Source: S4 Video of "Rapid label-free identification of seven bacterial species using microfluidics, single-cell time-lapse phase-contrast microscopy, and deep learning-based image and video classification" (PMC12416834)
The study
The authors film seven species of bacteria by phase contrast in a "mother machine", a chip whose narrow traps (about 1.5 µm wide) each hold a single column of cells, and train neural networks to tell the species apart. They also test how reducing the image resolution affects this.

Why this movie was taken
It is one of seven, one per species, illustrating the downsampling steps. The species is Acinetobacter baumannii (a Gram-negative rod, laboratory strain DA68153), with no drug treatment described. All 28 side-by-side strips are the same trap at the same time; the number above each is its width in pixels, from 52 (original) at left to 3 at right, reduced by Lánczos downsampling. There is no fluorescence: colours are the Viridis map applied to grayscale phase contrast (purple dark, yellow bright). Trap crops in the paper begin at a physical stop at the top, which holds cells but lets fluid pass. Images were taken every 2 min for about an hour; 35 frames here. No clock or scale bar is visible.

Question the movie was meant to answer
What can be seen of the cells and any change in them over time, and how does this depend on image resolution?

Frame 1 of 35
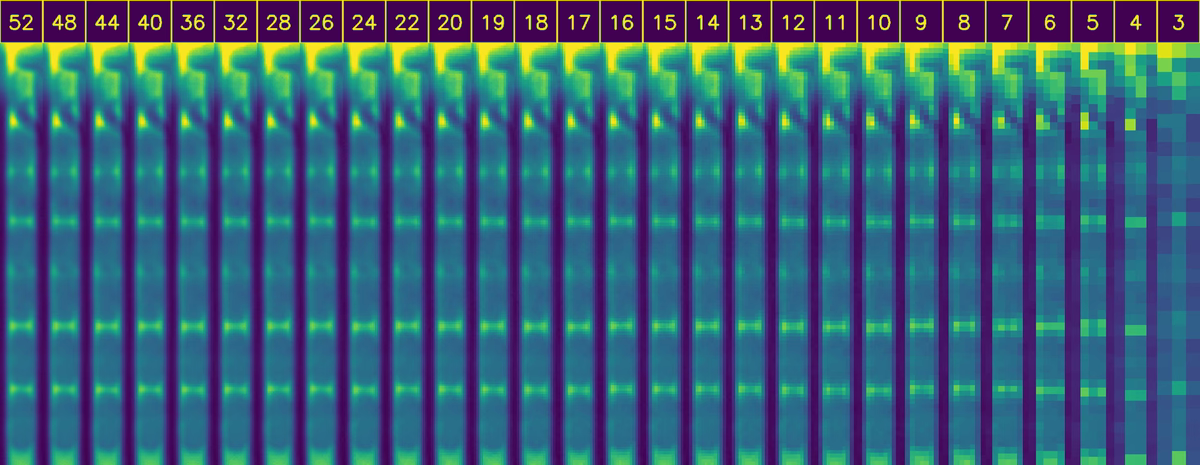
The system is a single file of *Acinetobacter baumannii*, short, plump Gram-negative rods that fill the width of the trap and lie pole to pole. Each cell normally elongates by building new envelope, copies and separates its chromosome, then constricts at midcell, where the FtsZ ring directs septum building. The stop holds the innermost cell while fluid passes, so growth should push the rest of the file toward the open end. With no drug described, the movie follows ordinary growth and asks how much of it survives loss of resolution.

The column is tightly packed and its cells appear to be at different stages of the cycle. Dense cytoplasm looks darker than the medium, which shows as bright bow-tie gaps where rounded poles meet. Between two such gaps, one long cell carries only a faint midcell band, probably an early constriction. Nearer the stop, a stronger band with bright flanks suggests envelope folding inward further along in division. The two cells toward the open end are shorter and lack a midcell band, so they were probably born more recently. One frame cannot show growth or whether daughters have separated. The wide gaps remain detectable at 5 pixels, but the faint band is largely lost.

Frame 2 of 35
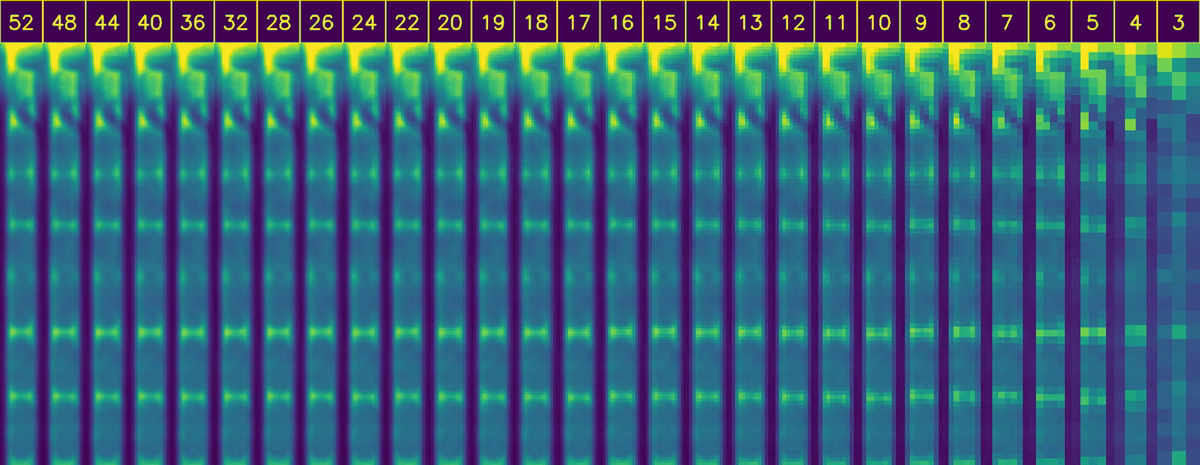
The column is growing, and because the stop blocks the inner end, the added length pushes every cell toward the open end. The junction nearest the stop shifts only slightly, while each one further out moves more, and the outermost gap has nearly left the view. This graded displacement means that elongation is spread among the cells; if the file were simply sliding, all junctions would move equally. The measured stretch lengthens by about 2–3%. At 2 min per frame, that suggests a doubling time near an hour, though one interval gives only a rough value. Turgor probably stretches the envelope while new peptidoglycan is inserted.

No new cell boundary appears. The long cell's midcell band is slightly clearer along one side, compatible with early constriction but too small a change to establish progress. At 5 pixels the wide gaps still register, but at 4 they fade as they shift across coarse pixels, without any matching loss in the finer strips.

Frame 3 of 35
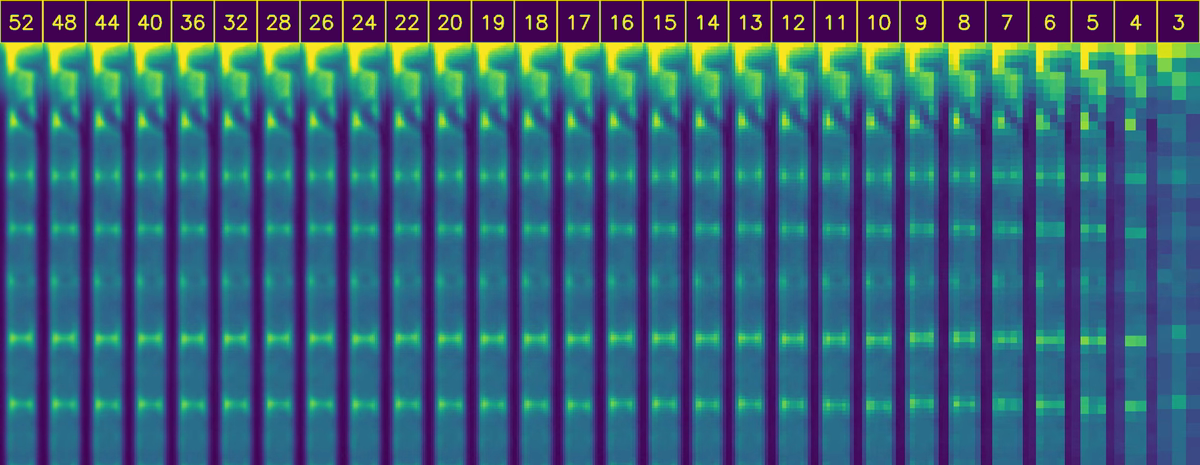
The file keeps elongating at about the same pace. The measured stretch gains roughly another 3%, and displacement again rises from almost nothing beside the stop to its largest at the outermost visible junction. The last gap, barely in view before, has now been pushed out of the crop. Two similar intervals strengthen the case for steady growth with a doubling time near 50–60 min. Each cell seems to contribute, as expected if envelope synthesis continues in all of them, but single-cell gains are too small to rank.

Division is advancing at the site nearest the stop. One of its flanks has brightened over the two intervals, and its centre, clearly dark in the first frame, has brightened much more, while the neighbouring gap has not. Dense cytoplasm is therefore being cleared from across this midcell, probably as septal wall closes the neck. The long cell lags behind: its midcell band remains brighter on one side and weak on the other, so its envelope may be starting to indent unevenly, or the cell may be slightly tilted in the trap.

At 4 pixels the wide gaps have reappeared, which confirms that their earlier fading came from coarse sampling, not the cells.

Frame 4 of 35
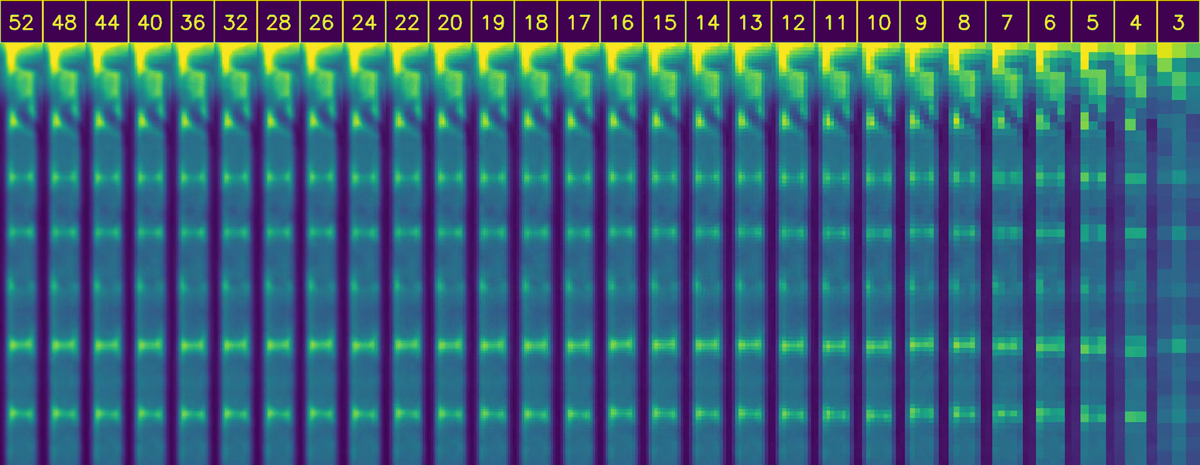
The whole file continues to elongate, perhaps slightly faster. The measured stretch gains about 3.5%, and displacement rises steadily from the junction nearest the stop to the outermost one. Taken alone, this interval implies doubling in about 40 min, but a small error in locating junctions could account for the difference from the earlier 50-60 min. The outermost complete cell seems to gain most, roughly 5% against 2.5-3% for the long cell. That could reflect real cell-to-cell variation, but it needs to persist before I would trust it.

Division still lags behind elongation. The long cell's midcell band is a little more distinct on the same side as before and weak on the other, so uneven indentation remains plausible, as does tilt. Nearest the stop, the band keeps bright flanks and a dimmer centre, without evident septum closure.

At 4 pixels, the widest gap has faded although it stays strong at finer resolutions, so the loss again comes from sampling.

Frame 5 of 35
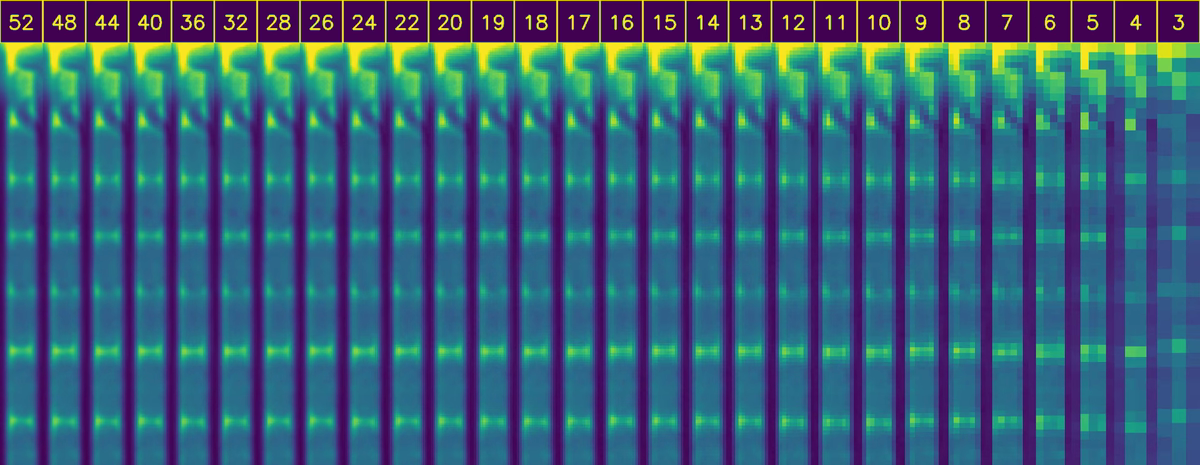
Growth continues close to its average pace: the measured stretch lengthens by about 2.5%, equivalent to doubling in roughly 55 min. This brings the estimate back to the earlier 50–60 min range, so the faster last interval was probably measurement scatter. The outermost complete cell gains only about 2%, against nearly 3% for the long cell, so its apparent lead did not persist. Elongation still looks shared along the file, as the increasing displacement away from the stop shows.

The long cell's midcell band is now slightly clearer, with a weak bright flank on the previously faint side and a darker centre between the flanks. Brightening at both edges favours early constriction over tilt alone: the envelope is probably beginning to fold inward around midcell while cytoplasm still connects the halves. The asymmetry remains, and no separation is visible.

At 4 pixels, the wide gap beyond this cell returns while the outermost one fades; both persist at finer resolution, so sampling again explains the swap.

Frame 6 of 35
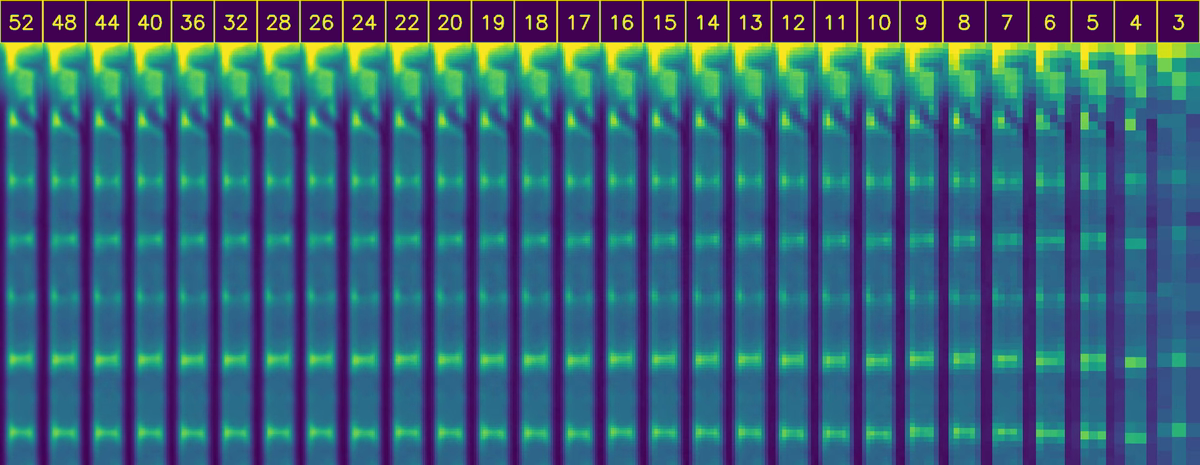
The column keeps elongating against the stop. The measured stretch gains about 4%, with little movement at the junction nearest the stop and the most at the outermost visible one. Averaged over all five intervals, growth is close to 3% per 2 min, so the doubling time is nearer 45–50 min than the 50–60 min I gave earlier. Both the innermost cell and the outermost complete cell lengthen by 3.5–4.5%, and the long cell does too, so wall synthesis still looks shared along the file.

The wide gaps on either side of the long cell look slightly thicker. Their poles may be rounding as new polar envelope matures and turgor bulges it, but a small focus change could do the same. The long cell's midcell band keeps its uneven flanks and darker centre, so its constriction has not visibly deepened. The band nearest the stop has held steady since it advanced in the first few minutes, so the septum there may already be closed or may still be finishing.

At 4 pixels the outermost gap reappears, although finer strips showed it throughout.

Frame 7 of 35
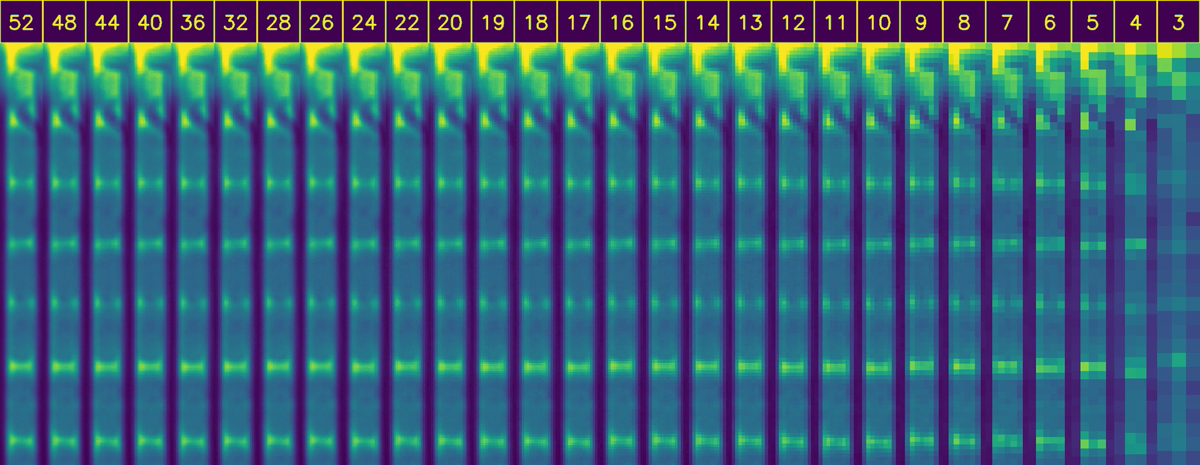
The long cell is probably moving further into constriction. The midcell band, long brighter on one side, now has a distinct bright spot at each edge with darker cytoplasm between them. This paired pattern continues the trend seen two frames ago and makes tilt alone less likely. It fits envelope folding inward all around midcell, probably as the FtsZ-guided machinery inserts septal peptidoglycan. The halves still look connected, and one side remains stronger.

Elongation continues alongside this: the measured stretch gains about 3%, with the outermost junction again moving most. The long cell itself lengthens by roughly 2.5%, so it keeps growing while it constricts. The band nearest the stop keeps its bright flanks and dimmer centre, with no clear advance.

The paired spots are hard to distinguish in the coarsest strips, so early constriction is lost well before the wide gaps. At 4 pixels even the gap beyond the long cell dims as it spreads across coarse pixels.

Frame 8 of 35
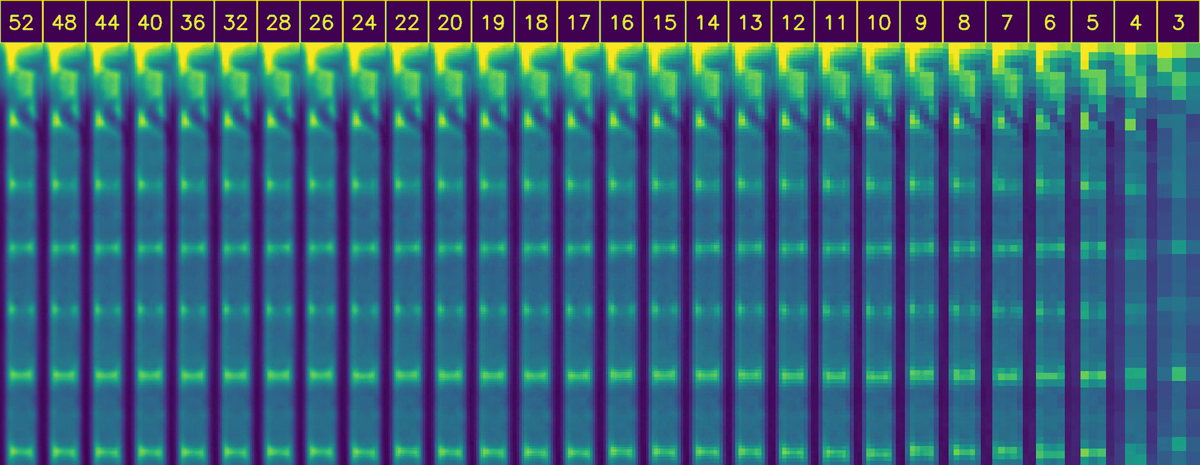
Early constriction now looks sustained in the long cell. The paired bright spots at its midcell persist and are slightly stronger, with connected cytoplasm still between them, so a passing focus change is a less likely explanation. The envelope is probably being drawn inward as septal wall is added, but the ingrowth is slow compared with the 2-min interval and the daughters have not separated.

The cell also keeps elongating, by about 3%. The whole measured stretch gains about 3.5–4%, at the fast end of earlier intervals but within their scatter, so a doubling time of about 45 min still fits. Displacement again increases away from the stop.

In the band nearest the stop, one flank is dimmer than before while the other stays bright. Slight tilt or focus could cause that, so it does not show division advancing.

At 4 pixels, the gap on the long cell's stop-facing side fades although finer strips retain it, repeating the sampling effect.

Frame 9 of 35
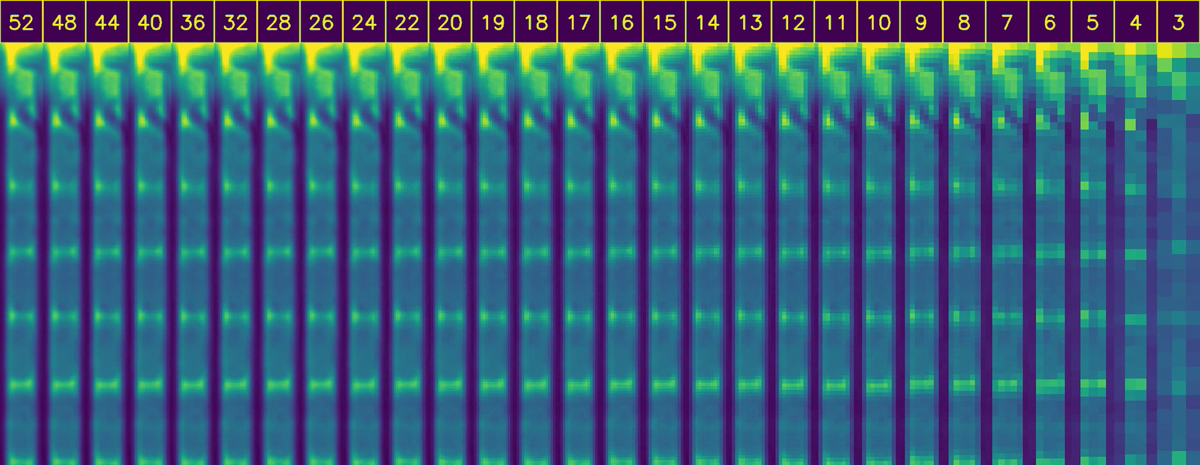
The long cell's constriction has advanced in one 2-min interval. Through the previous frame, two bright midcell spots flanked darker, connected cytoplasm. Both spots are now stronger, and the centre between them has brightened too. Less dense cytoplasm now spans the cell's middle, as expected if septal wall synthesis is narrowing the neck from all sides. The centre is still dimmer than in the full gaps, so the daughters are probably not yet separated.

Growth has not paused for this: the long cell gains about 4%, as does the file overall, with displacement again rising away from the stop. The neighbouring cell on its stop-facing side may show very faint edge spots at its own midcell, perhaps an incipient division site, but these are close to the background texture. The band nearest the stop remains lopsided.

The deepening constriction now registers at 5 pixels, where the original faint band was largely lost, so detectability depends on division stage as well as resolution.

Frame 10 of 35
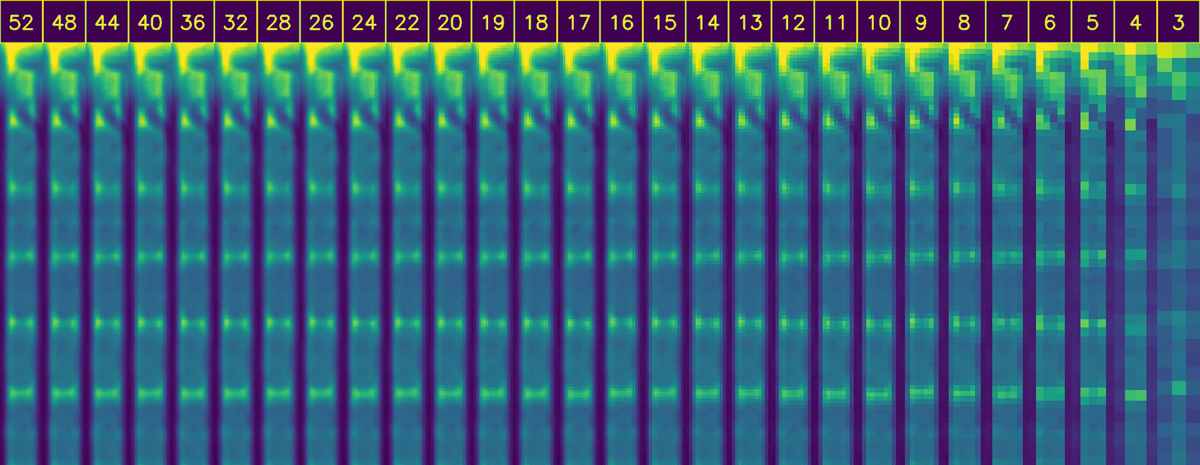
The long cell is carrying its constriction further. Both midcell edge spots are stronger and more compact than 2 min ago, so the envelope has probably folded deeper. The centre stays dimmer and has not clearly brightened again, which fits a narrow cytoplasmic neck. However, the junction on the cell's stop-facing side now looks much the same, with bright edges and a dimmer middle. Band brightness alone therefore cannot show whether cytoplasm still connects the daughters or a septum has closed.

Elongation continues: the long cell and the measured stretch each gain about 3%, with both prospective daughters lengthening. This growth pushes the outermost visible boundary out of the crop. In the stop-facing neighbour, the faint midcell edge marks persist but barely strengthen, so a new division site remains tentative.

At 5 pixels the constriction now stands out more than the gap on its stop-facing side, so a coarse strip cannot reliably distinguish a dividing cell from two separate ones.

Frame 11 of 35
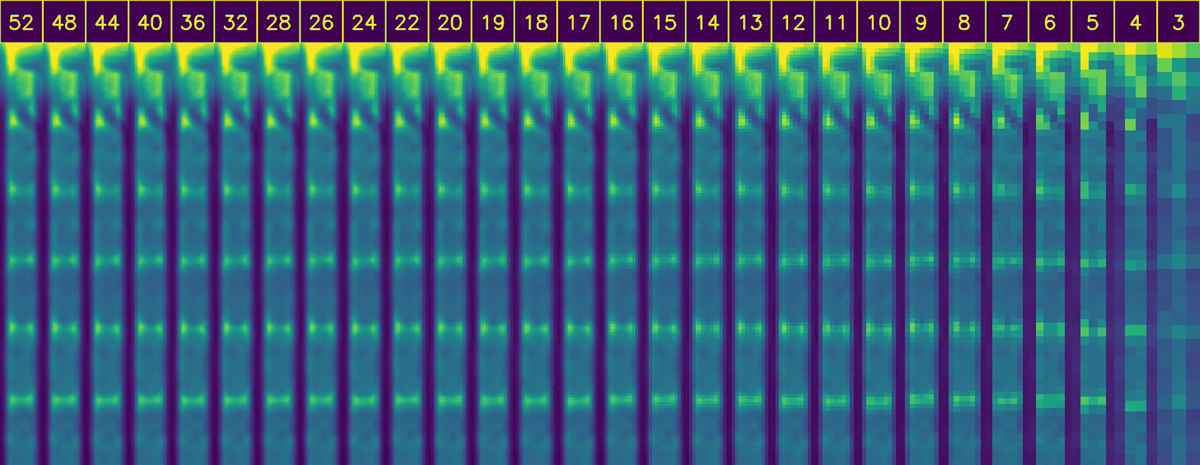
Elongation continues while the long cell's constriction holds. The bright midcell edge spots are about as strong as 2 min ago, with a dimmer centre, so the recent advance has slowed or is now too fine to resolve. Septal wall may still be closing the neck, or the daughters may already be sealed and pressed together; phase contrast cannot tell which.

The measured stretch gains about 2.5%, with displacement rising away from the stop. The stop-facing neighbour lengthens by roughly 3%, against about 2% for the long cell, although one interval is too noisy to rank them. The neighbour's faint midcell edge marks persist, perhaps slightly clearer, which makes an incipient division site a little more plausible.

At 5 pixels, the gap on the long cell's stop-facing side now nearly matches the constriction, so the contrast I noted earlier owed something to pixel alignment. At 4 pixels the constriction appears abruptly while the outer gap dims; finer strips show little of either change.

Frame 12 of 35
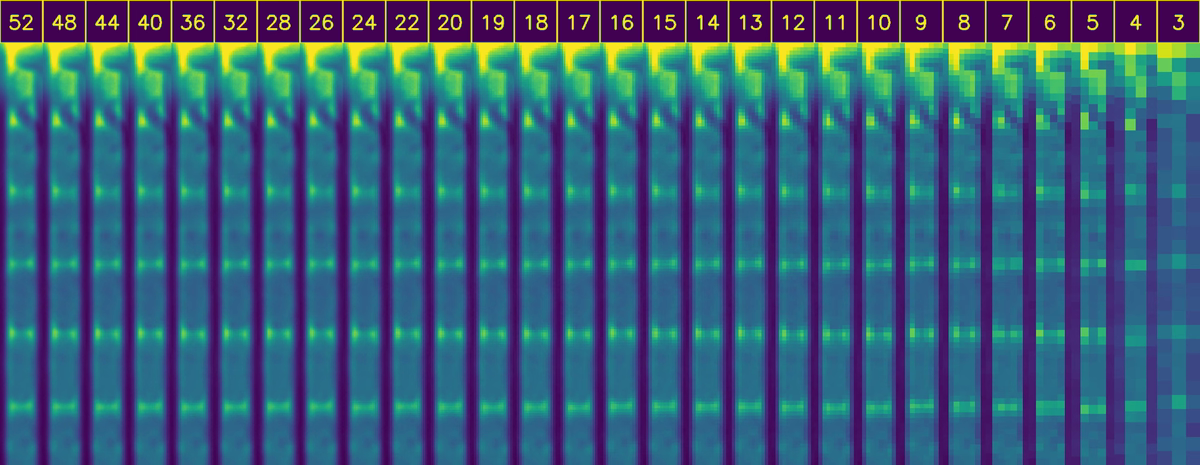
The file keeps elongating while division at the long cell's midcell shows no further visible progress. Its edge spots and dimmer centre have barely changed since two frames ago. The fast infolding of the envelope seen earlier has therefore levelled off, probably because what remains, closing the septum and splitting the shared wall between new poles, is too fine for phase contrast to show.

The measured stretch gains about 2.5%, within the earlier scatter, with displacement still largest farthest from the stop. The long cell gains about 2% for a second interval, against about 3% for its stop-facing neighbour; the difference is still close to measurement error. The neighbour's faint edge marks move with its midcell as it lengthens, which favours a cell-borne division site over trap texture, but they have not strengthened. A slightly darker patch beside them could be denser cytoplasm or a focus effect.

At 4 pixels the gap on the long cell's stop-facing side is now prominent, although it hardly changes in finer strips.

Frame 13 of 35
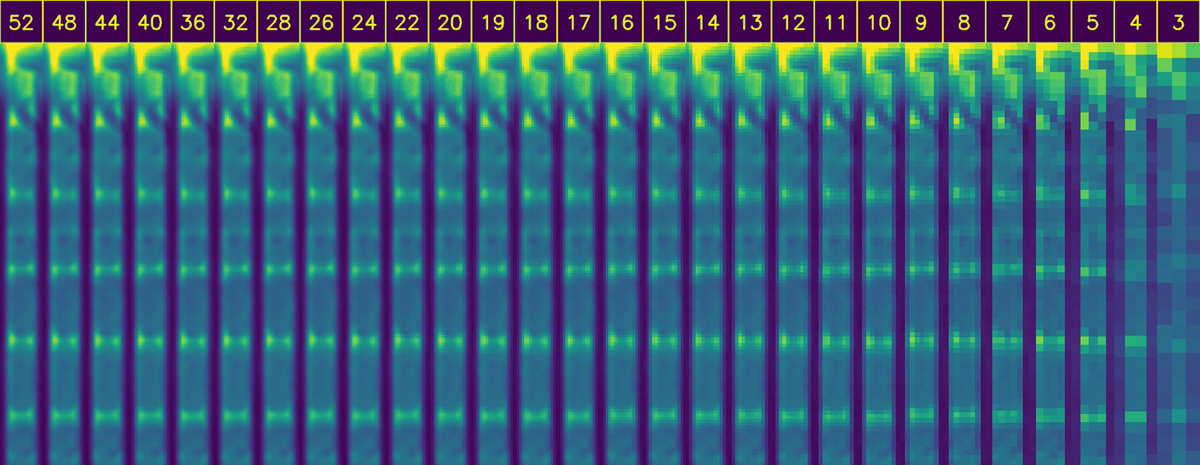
The file keeps elongating at its established rate. The measured stretch gains about 3%, each junction moving further than the one nearer the stop. The long cell lengthens by nearly 3%, both prospective daughters contributing, so its earlier two slower intervals were probably scatter rather than a slowdown near division.

Its stop-facing neighbour gains about 3.5% and may be starting its own division cycle: the faint edge marks near midcell are slightly clearer, but far weaker than the long cell's constriction. The darker patch beside them is more distinct. It lies about 60% of the way along the cell, where a fainter patch was already visible in the first frames, so a feature carried inside the cell is likelier than trap texture. The innermost cell carries a similar dark spot near one side, present for several frames. Dense cytoplasm or a storage granule could do this, though phase contrast cannot identify it.

At the long cell's midcell, one edge spot is brighter while the centre stays dim, so septum closure remains unresolved. At 4 pixels this constriction stands out while the stop-facing gap dims, again through sampling.

